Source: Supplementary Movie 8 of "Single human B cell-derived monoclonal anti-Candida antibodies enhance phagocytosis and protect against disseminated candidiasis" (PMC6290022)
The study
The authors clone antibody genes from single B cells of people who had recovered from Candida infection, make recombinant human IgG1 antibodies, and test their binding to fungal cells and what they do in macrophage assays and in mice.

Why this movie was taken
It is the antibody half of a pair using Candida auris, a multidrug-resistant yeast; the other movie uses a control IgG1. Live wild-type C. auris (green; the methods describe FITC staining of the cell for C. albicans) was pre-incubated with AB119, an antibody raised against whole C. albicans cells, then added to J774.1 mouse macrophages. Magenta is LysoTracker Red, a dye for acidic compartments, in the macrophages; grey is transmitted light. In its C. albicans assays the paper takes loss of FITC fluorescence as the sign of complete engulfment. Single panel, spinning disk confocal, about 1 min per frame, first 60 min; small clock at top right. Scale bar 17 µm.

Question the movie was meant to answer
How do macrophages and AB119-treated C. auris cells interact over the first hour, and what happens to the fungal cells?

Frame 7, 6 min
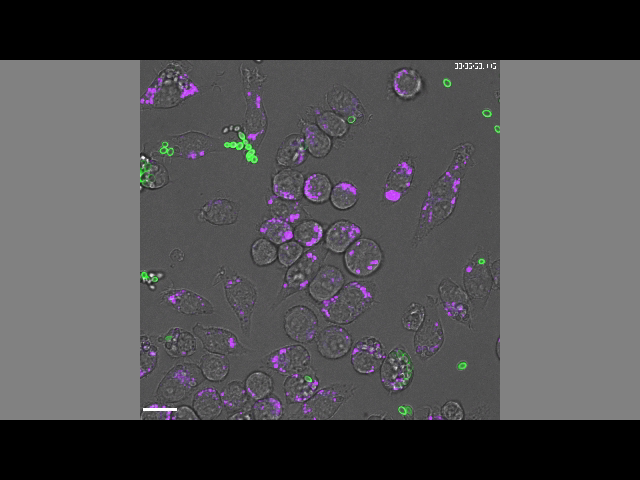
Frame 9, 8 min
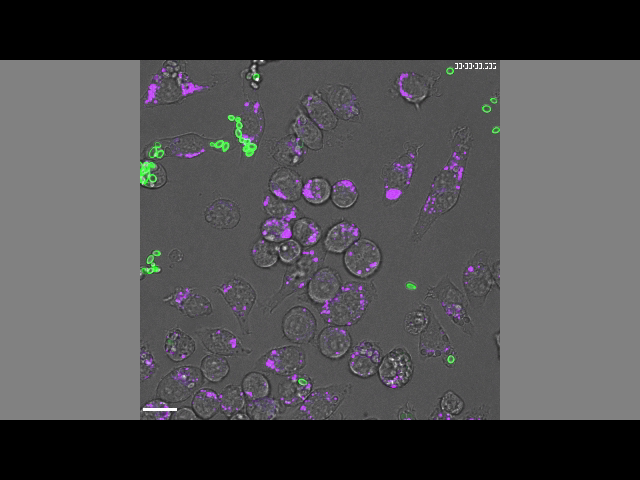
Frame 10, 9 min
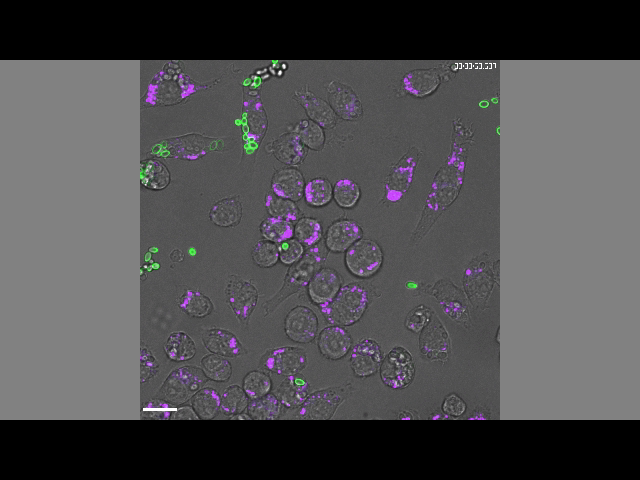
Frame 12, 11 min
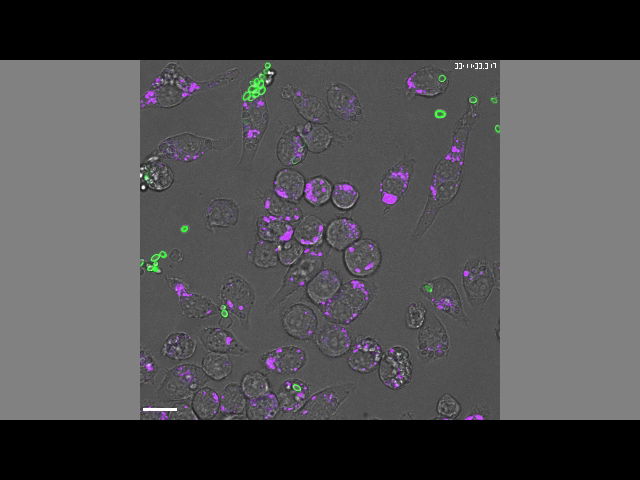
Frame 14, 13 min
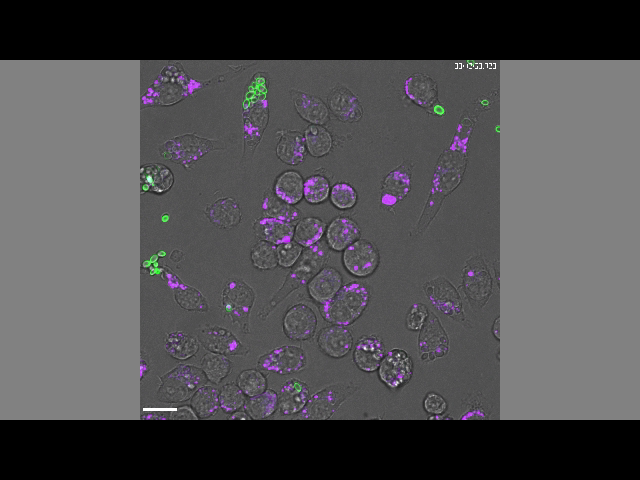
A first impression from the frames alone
About ten clumped yeasts lose FITC together one to two minutes after the macrophage closes around them. Seen: the clump docks at 8-9 min, lies inside the outline and still bright at 13 min, and is nearly FITC-negative by 15 min, with oval bodies remaining. Free yeasts stay bright. Inference: either one spacious phagosome holds the whole clump and acidifies as a unit, or many cups close almost at once. Clumping, whether from AB119 cross-linking or from natural aggregation, would then change uptake from one-by-one to bulk.

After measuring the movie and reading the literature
Some clumped yeasts lose their dye together
In 4 of 11 yeast clumps looked at, nearly all the yeasts went dark within one one-minute frame as a macrophage took them in, including one clump of about ten Candida auris whose first yeasts had been held about four minutes and last about one.

The tests that would decide the mechanism cannot be run here: there is no membrane marker, no pH-insensitive dye, no stack, and LysoTracker did not rise at the moment of loss. What follows is about timing only.

The observation holds. A macrophage in the upper left receives about ten clumped yeasts at its upper end. The first are in its grip at frame 10, the tail still protrudes at frame 13, the outline covers the clump at frame 14, and at frame 15 all visible yeasts are dark: peak green 181 to about 25, sum 26,348 to 184. Most other yeasts change little across that step, and the swallowed bodies stay visible without green. Focus is a real hazard: one yeast blinks off for a frame and returns, and local sharpness falls at frame 15. The clump, however, never regains its green in the following frames.

It is not a rule. Of 11 clumps viewed, not blind, four went dark in one frame, four were staggered, and three were graded or could not be scored. The joint ones are this clump, a branched chain on the same cell, and two clumps of three to four C. albicans yeasts in Movie 2, the latter by eye because my trace lost the cell. In the chain, one projecting yeast stayed bright a frame longer. Among the staggered are the top-left and bottom-right macrophages of this movie.

For the upper clump, contact does not set the time: the first yeasts waited about four minutes, the last about one. A simulation with assumed spread makes fully independent timing unlikely. Near-simultaneous sealing under one advancing cover, followed by acid quenching of FITC, is the best account, at about 65%; sealing and acid are both inferred. One minute sampling and a clipped display may exaggerate the step, since 41% of the signal had already gone one frame earlier.

One spacious phagosome is not supported but not excluded. No wide lumen is visible, and the lagging yeast and later separation in the chain argue for several tight compartments there. Tight phagosomes can hold internal pH gradients, so timing cannot count compartments.

Clusters are larger with AB119 than with control IgG1 (visible in Fig. 9), but one movie each cannot show cross-linking.

The paper does not describe clumps or joint loss. Bulk uptake of bacterial clumps by J774 cells is known, and acidification within minutes of fungal enclosure has been measured. What is left as new is small: minute-scale joint loss in some yeast clumps, and a caution on per-yeast engulfment times.

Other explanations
1. One spacious phagosome acidifying as a unit. For: joint loss in the compact upper clump. Against: no spacious lumen seen; yeasts tightly packed; the lower chain has a bright yeast beside dark ones and its yeasts later lie apart. About 25% for the upper clump, 10% for the lower chain. Not decidable from timing.
2. Several cups closing almost together. For: tight outlines, lagging side yeast, later separation. Against: needs coordination within 1 min despite staggered contact. About 40%.
(1 and 2 are the two forms of the near-simultaneous closure given 65% above.)
3. Joint focal shift. For: focus strongly gates green; sharpness falls at frame 15. Against: green-negative for many frames with bodies visible, other yeasts largely unchanged. About 7%.
4. Sampling and display: clipped display and 1 min frames turn staggered dimming into a step. For: 41% of the sum gone already 13 to 14, weak residual in 15-16. Against: does not remove 3-4 min contact stagger. About 20% as the main cause.
5. Remainder, for example shared acidification before closure: about 8%.
Separate question, AB119 as cause of clumping: large-cluster green area up to 1,374 px with AB119 against at most 371 px with control IgG1 in the frames printed; one movie each, natural aggregation or budding not excluded. Cannot tell.

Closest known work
Nearest: PMC5047892 (opened, passages): J774 macrophages hold clumps of at least five M. abscessus in phagocytic vesicles at 3 h. Same: one macrophage line taking up clumps in bulk. Differs: bacteria, endpoint, no timing. Left as new: minute-scale joint FITC loss in a yeast clump despite staggered contact.
PMC8674758 (opened, passages): Mtb aggregates acidify less per bacillus, modelled by phagosome surface to volume; 6 h endpoint.
PMC9589029 (opened, passages): same AB119/AB140; LysoTracker halo a median 2 min (C. albicans) or 4 min (C. glabrata) after enclosure; clumps not found by search.
PMC9680789 (opened, passages): pH gradients can persist inside one tight phagosome, so timing cannot count compartments.
PMC6290022 (opened): source, no account of clumps.
PMC5319838 (abstract only): Mtb aggregate uptake, cell death.
PMC10957086 (opening only): C. auris aggregates naturally, by adhesin-dependent and independent routes.

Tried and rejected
Global focus or laser failure (other yeasts largely unchanged). Bleaching (free yeasts still green near the end, though flickering). LysoTracker: magenta in the cell 9,664 at frame 14 and 8,404-9,584 in frames 15-16, no rise. Clock crop failed; times come from the frame list. Automatic yeast count unreliable. Movie 2 numerical trace withdrawn, window error. A bottom-left cluster was traced (26,893 to 440, frames 2-3) but not viewed closely and is not counted. Free yeasts in Movie 1 also lose green by frame 12, so FITC loss is not specific to engulfment in every movie.

